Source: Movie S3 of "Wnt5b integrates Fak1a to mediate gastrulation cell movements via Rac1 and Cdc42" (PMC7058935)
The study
The authors reduce focal adhesion kinase Fak1a in zebrafish embryos with an antisense morpholino (fak1a tMO1) and examine cell movements during gastrulation.

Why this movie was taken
It appears to belong to the cell transplantation experiment. Donor embryos received rhodamine dextran, a fluorescent tracer that fills the cells, plus 5 ng of standard control morpholino or fak1a tMO1. Donor cells were moved at sphere stage into unlabelled hosts, either untreated or fak1a morphant, and lateral hypoblast cells were filmed by epifluorescence. Bright cells are donor cells; the host is dark. Single greyscale panel; the paper's stills have the animal pole at the top and vegetal pole at the bottom. Recordings are described as 30 min; frame interval and scale are not given. Unsure: the text calls Movies S1-S4 unlabelled DIC films and S5-S8 the transplants, so the numbering does not match and the donor/host combination is unknown.

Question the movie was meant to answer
How do the donor cells move and extend protrusions in this host, and in which directions?

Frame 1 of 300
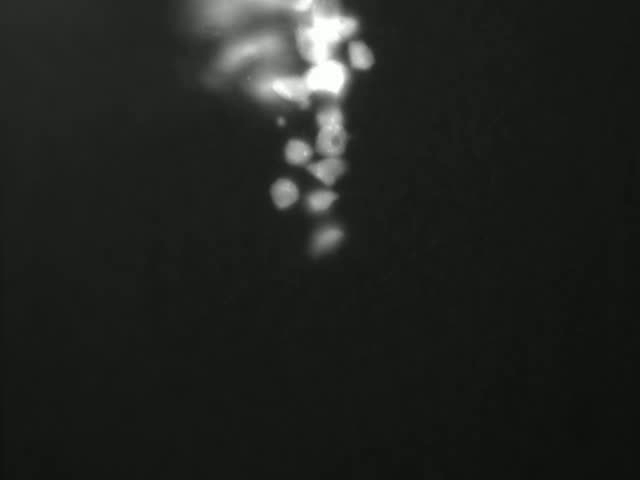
Lateral hypoblast cells in the zebrafish gastrula are mesendodermal cells that have moved inward at the blastoderm margin and migrate between the yolk and the overlying epiblast. In normal embryos they first spread toward the animal pole, then converge dorsally, extending actin-rich protrusions that grip neighbours and fibronectin matrix. Fak1a, a kinase at integrin adhesions, helps couple that grip to actin and adhesion turnover, while Wnt5b signals through the non-canonical pathway that helps polarise these movements. Transplantation asks whether a cell's motility depends on its own Fak1a or on that of its surroundings, though which donor and host were combined here is uncertain.

The donor cells, filled with rhodamine dextran, are now partly dispersed among unlabelled host cells. On the animal side, if the orientation matches the stills, they remain crowded and overlap at several depths; vegetally, they separate into a loose file. Two cells beside the file are nearly round, whereas others are angular or taper to short points, probably protrusions or sites of contact with unseen host cells. One cell has a small dextran-free spot, perhaps a vacuole. The mixed shapes suggest differing protrusive activity, but one frame cannot show direction or persistence.

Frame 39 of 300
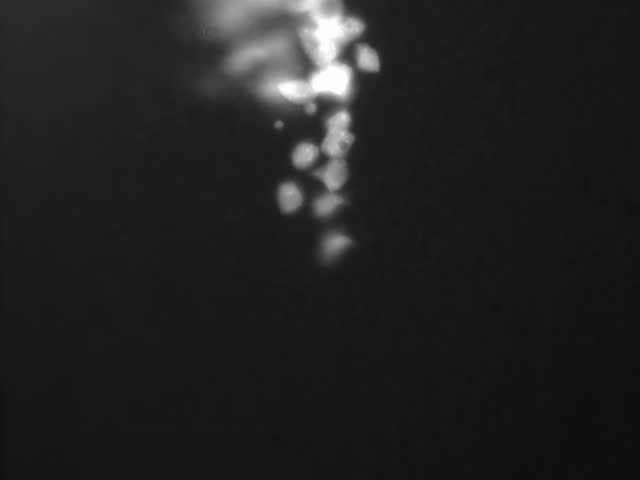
The donor cells are remodelling their edges while barely changing neighbours, so shape change is outpacing rearrangement. Most have shifted together by about a quarter to a third of a cell diameter, sideways and slightly vegetally, with the file's order intact. Tissue could be carrying them, or they could be migrating slowly. Drift of the whole embryo is less likely to explain it all, because a small dextran-filled body near the round cells moved slightly the opposite way sideways. The most vegetal cell moved a little farther than the others.

The wedge-shaped cell in mid-file has rounded its body and narrowed one corner into a fine process facing the round cells. The tip of that process never advanced toward them; it lagged while the body moved ahead, so it is more likely a trailing corner drawn thin by a held contact than a new protrusion. The most vegetal cell sharpens a point on the opposite side, in the direction of the shift, where actin polymerisation is the likelier driver. The cell with the dextran-free spot develops a knobbly border, possibly blebs. The round cells become oval to differing degrees without long protrusions, so they are deformable, but weakly polarised. A second small dextran-filled body has come clear of a cluster cell's edge, either shed from it or simply emerging from overlap.

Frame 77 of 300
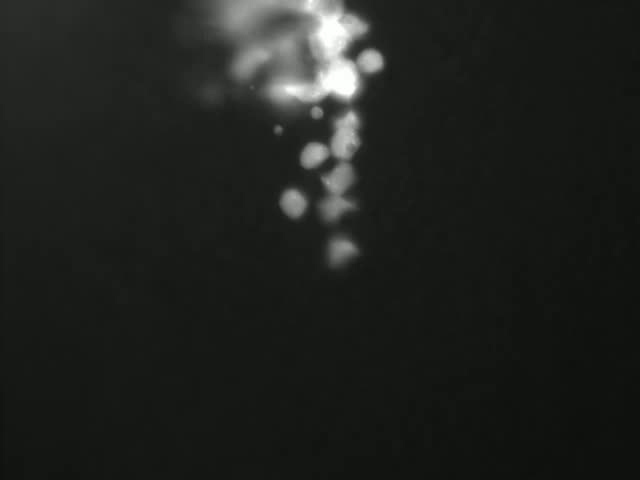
The donor cells keep reshaping, and points facing the direction of travel persist while a trailing one is withdrawn. The two most vegetal cells in the file keep a point facing away from the round cells, a stable polarity that probably reflects sustained actin assembly or a held contact. The mid-file cell's fine process on the opposite side has shortened into a blunt corner: its tip lagged at first, then slid forward after the body, which fits a trailing attachment giving way and being pulled in.

The file and the nearer round cell shifted together, whereas the farther round cell moved less sideways, so drift of the whole embryo cannot explain all the motion. Neighbour order still holds, which fits tissue carrying the cells as well as slow migration.

The angular cell beside the crowded cluster has gradually become round, probably by losing adhesion or raising cortical tension. Rounding for mitosis is possible, but no division is visible.

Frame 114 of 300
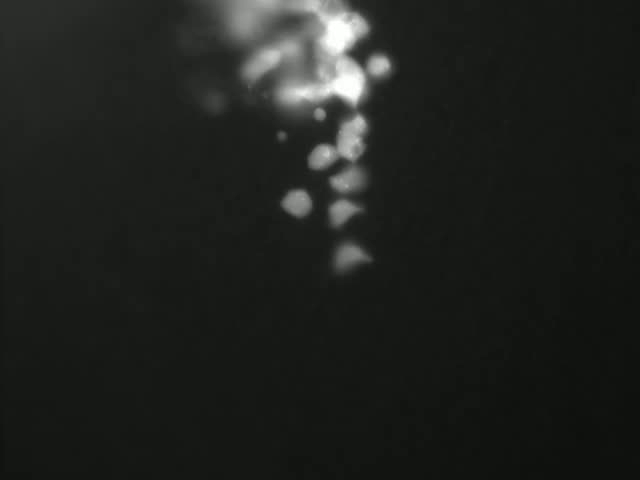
The two most vegetal cells in the file are now moving the way their protrusions point. The most vegetal cell has drawn its point into a longer, sharper taper facing away from the round cells. Its neighbour has slimmed its point into a fine spike, but its rear moved up more than its front, so that cell shortened overall. Both bodies advanced by about a quarter to a third of a cell diameter. This agreement favours leading protrusions, probably built by actin assembly and gripping unseen host cells or matrix. If dorsal lies that way, it would suit convergence, but the side is unknown.

The farther round cell moved only about half as far sideways, as did two small dextran-filled bodies, perhaps cell fragments. That slower shift may be background tissue flow or drift, with the file cells adding movement of their own. The same round cell has become angular, with a corner left behind on its trailing side, perhaps a held contact. The nearer round cell has closed on the cell with the dextran-free spot.

A bright cluster cell has drawn out a point vegetally, toward the animal end of the file, so protrusion directions remain mixed. The cell that rounded up has not divided.

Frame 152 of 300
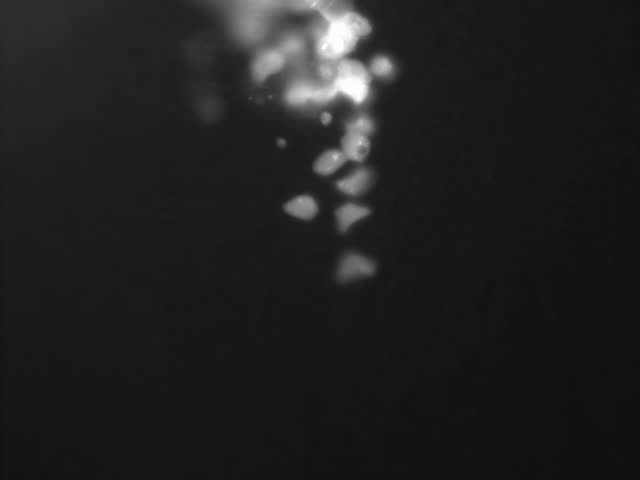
The donor cells continue to shift away from the round-cell side, but their protrusions are turning over, so a stable direction of travel does not require one permanent protrusion. The farther round cell has become a teardrop: its body moved forward while its trailing tip barely moved. That supports the held-contact idea, with a rear attachment resisting traction or tissue flow. Slow adhesion release might be involved, since fibroblasts lacking FAK build large, stable adhesions and migrate poorly [PMC2270904], but one cell cannot show that.

The most vegetal file cell has lost its sharp leading taper, probably by retraction or broadening, though softer focus contributes. It moved more vegetally than sideways, widening the gap to its neighbour. That neighbour keeps its leading point but has drawn out a second corner vegetally.

The bright cluster cell has withdrawn its vegetal point, which was therefore transient. A faint, deeper donor cell shifted slightly the opposite way sideways, further evidence against uniform embryo drift.

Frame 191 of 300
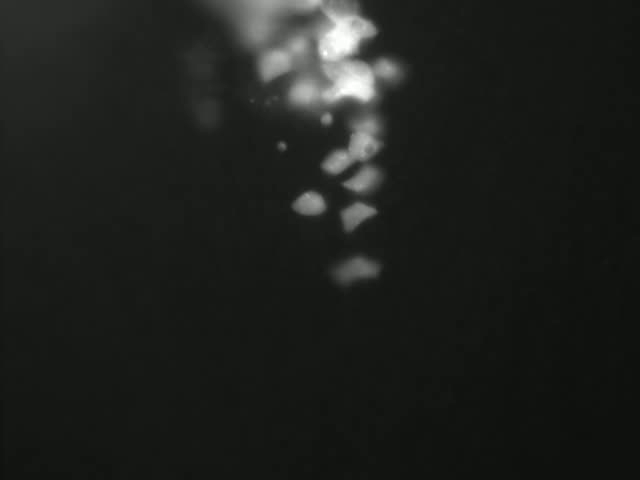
The farther round cell is freeing its rear and moving as a whole. Its trailing tip held at first while the body advanced, then slid forward, shortening the teardrop. Gradual detachment or sliding of a rear contact fits better than a sudden snap, with cortical contraction probably drawing the tail in. The tip did release, so this cell's adhesions can turn over here.

The two small dextran-filled bodies hardly moved sideways, while this cell nearly matched the upper file cells. Its sideways motion is therefore unlikely to be just background flow, as I suggested earlier, although different tissue depths could still move at different speeds.

The mid-file wedge cell has sharpened a trailing point, whereas a bright cluster cell has extended a point in the travel direction. Lower in the cluster, a streak-shaped cell has begun to part from the bright cell beside it and become more compact, so the crowded donors are still loosening among the host cells. The most vegetal cell lengthened at both ends, its centre scarcely advancing sideways: spreading in opposite directions, or being stretched, gives little net movement. Its soft focus limits the detail.

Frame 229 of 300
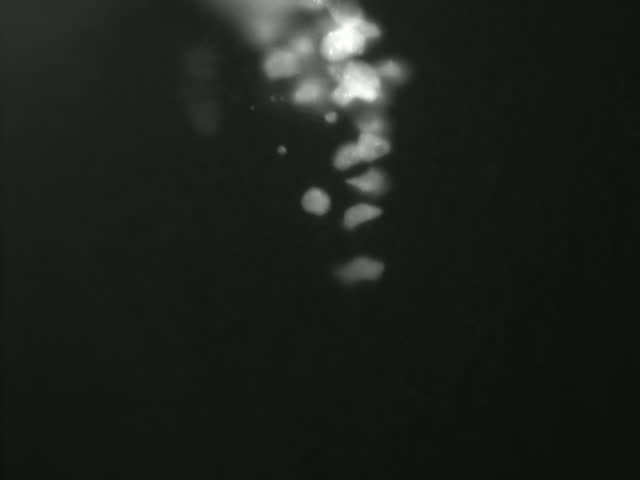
The farther round cell has completed its rear retraction: its trailing tip advanced about twice as far as its front, turning the teardrop into a nearly round cell. The smooth shortening favours gradual adhesion release with cortical contraction. It gained no visible leading protrusion, so its movement may come from short protrusions that dextran does not resolve, or from host cells carrying it.

The mid-file wedge cell is at the opposite stage, stretching its trailing point into a finer, concave taper as its body moves ahead. Its tip slides forward too, so the rear contact probably yields rather than anchoring the cell. The next vegetal cell has drawn in its vegetal corner but kept its leading point, aligning itself more closely with travel.

The nearer round cell moved sideways and animalward against the cell with the dextran-free spot, through either contact or overlap in depth. One small dextran-filled body shifted sideways while the other did not, so they are a weaker background reference than I implied.

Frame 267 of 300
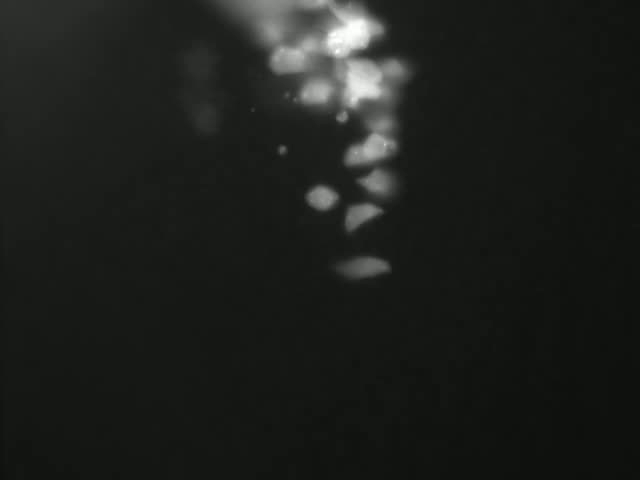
The donor cells are still cycling through front extension and rear retraction, each out of step with its neighbours. The farther round cell, recently rounded, is repolarising: its front advanced more than half as far again as its rear, drawing it into a lozenge with short points along the travel axis. The mid-file wedge cell's trailing tip has begun to catch up with its body, shortening the taper, probably as rear contacts yield and the cortex contracts.

The most vegetal cell has narrowed its leading end into a new taper while its blurred rear lags, so it lengthens more than it travels. Its neighbour has nearly stalled and redrawn a vegetal corner, so the alignment I noted earlier was temporary. The cell with the dextran-free spot now carries that spot in a rimmed bulge at its leading edge, perhaps a vacuole pushed forward or a bleb, with the nearer round cell following close behind it.

Upper file cells moved about a third of a diameter while the stalled cell barely moved, making uniform drift unlikely. Yet the small dextran-filled body beside the cluster moved at least as far as they did. If it is a fragment unable to crawl, surrounding tissue may be carrying nearby donors too, unless it is attached to one.

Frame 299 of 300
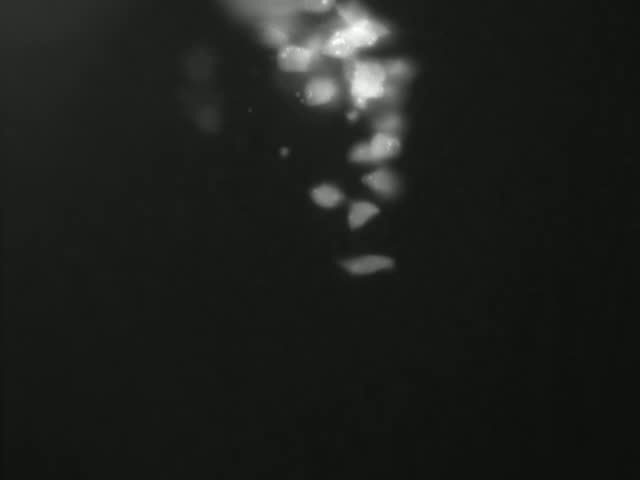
The donor cells end the recording still moving the same way, with retraction now prominent in mid-file. The stalled cell holds its sharp leading point at first, then draws it into a blunt corner while its rear creeps forward, leaving the body compact. The front that seemed stably polarised early on was therefore long-lived but not permanent, probably because actin assembly fell or its grip yielded under cortical contraction. The mid-file wedge cell's trailing tip keeps catching up. The most vegetal cell still advances its front, and the faint end of its rear at last follows by a similar distance, so it travels with little further lengthening but stays strongly elongated. The farther round cell keeps a short leading point, now almost reaching the blunted cell.

The small body beside the cluster outpaced most nearby donors as it closed on a bright cell, which has a short knob facing it. Attachment to that cell may explain the body's motion better than shared tissue flow.

The cells can thus protrude, release and advance together here, but without knowing donor and host, none of this can be assigned to Fak1a.

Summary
Lateral mesendodermal cells move by extending actin-based fronts, gripping neighbours or matrix, and releasing their rears; flow of surrounding tissue can also carry them. Here, dextran-filled donor cells travelled about one and a half to two and a half cell diameters to one side, the nearer round cell farthest. The file holds about 180 distinct images, so if it spans the stated 30 min they are roughly 10 s apart and each numbered frame stands for about 6 s.

Up to frame 77 (about 8 min), the cells reshaped while keeping neighbour order, and the two most vegetal file cells held leading points. By frame 152 (15 min), the farther round cell had become a teardrop with a held rear; by frame 229 (23 min), it had retracted that tip and rounded, and a streak-shaped cluster cell had parted from its bright neighbour. The mid-file wedge cell then trailed its own taper. By frame 299 (30 min), the farther round cell had repolarised, the most vegetal cell had lengthened along the travel axis, and its neighbour had blunted its front. The nearer round cell had closed on the file. Tissue flow probably contributed, but I cannot separate its share.

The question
Partly answered. The donor cells moved predominantly toward one side throughout, away from the round cells, with a vegetal shift mainly before frame 152, smaller except in the most vegetal cell. Leading points often matched this travel (frames 77, 152 and 229). Vegetal points and corners also formed, so protrusions were biased rather than uniform. The trailing tapers of the wedge and farther round cells look like held rears rather than backward protrusions, because their tips lagged and then slid forward. Fronts could persist yet were not permanent, and rears released gradually (frames 152 to 229).

Whether the sideways direction is dorsal is unknown. Dextran does not resolve fine protrusions, tissue flow is not measured, and the donor and host are unidentified. In two sibling fluorescence films, also without a stated combination here, tracked donors moved half a diameter or less sideways (Movie S4) or mainly vegetally (Movie S5), so the strong sideways travel is not common to the series; stage, position and orientation could explain that as well as Fak1a. The movie therefore cannot show whether Fak1a acts within the cells or through their surroundings.

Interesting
1. Vegetal movement faded while sideways movement continued. The farther round cell moved vegetally until about frame 152 and the most vegetal cell until about frame 191; both later shifted animalward, the round cell by nearly half a diameter. A small dextran-filled body kept moving vegetally, but at less than half its earlier speed. Epibolic flow might be giving way to convergence, or the embryo might have rolled. Confidence is moderate for the change, low for its cause. Tracking labelled host nuclei and yolk landmarks would separate these.

2. The most vegetal cell ended strongly elongated along the travel axis, nearly three times as long as wide, its rear lagging. This could be mediolateral polarisation or stretching between contacts. The shape change is clear, its cause uncertain. Imaging membrane, actin and paxillin reporters, then laser-cutting the rear, would test for tension.

3. Small dextran-filled bodies lie around the cluster, one of which came clear of a cluster cell's edge by about frame 39, with more tiny specks by frame 152. They could be shed fragments, dying cells or transplant debris. Their presence is clear; their origin is a guess. Membrane imaging with a caspase reporter, compared across donor–host combinations, would help.

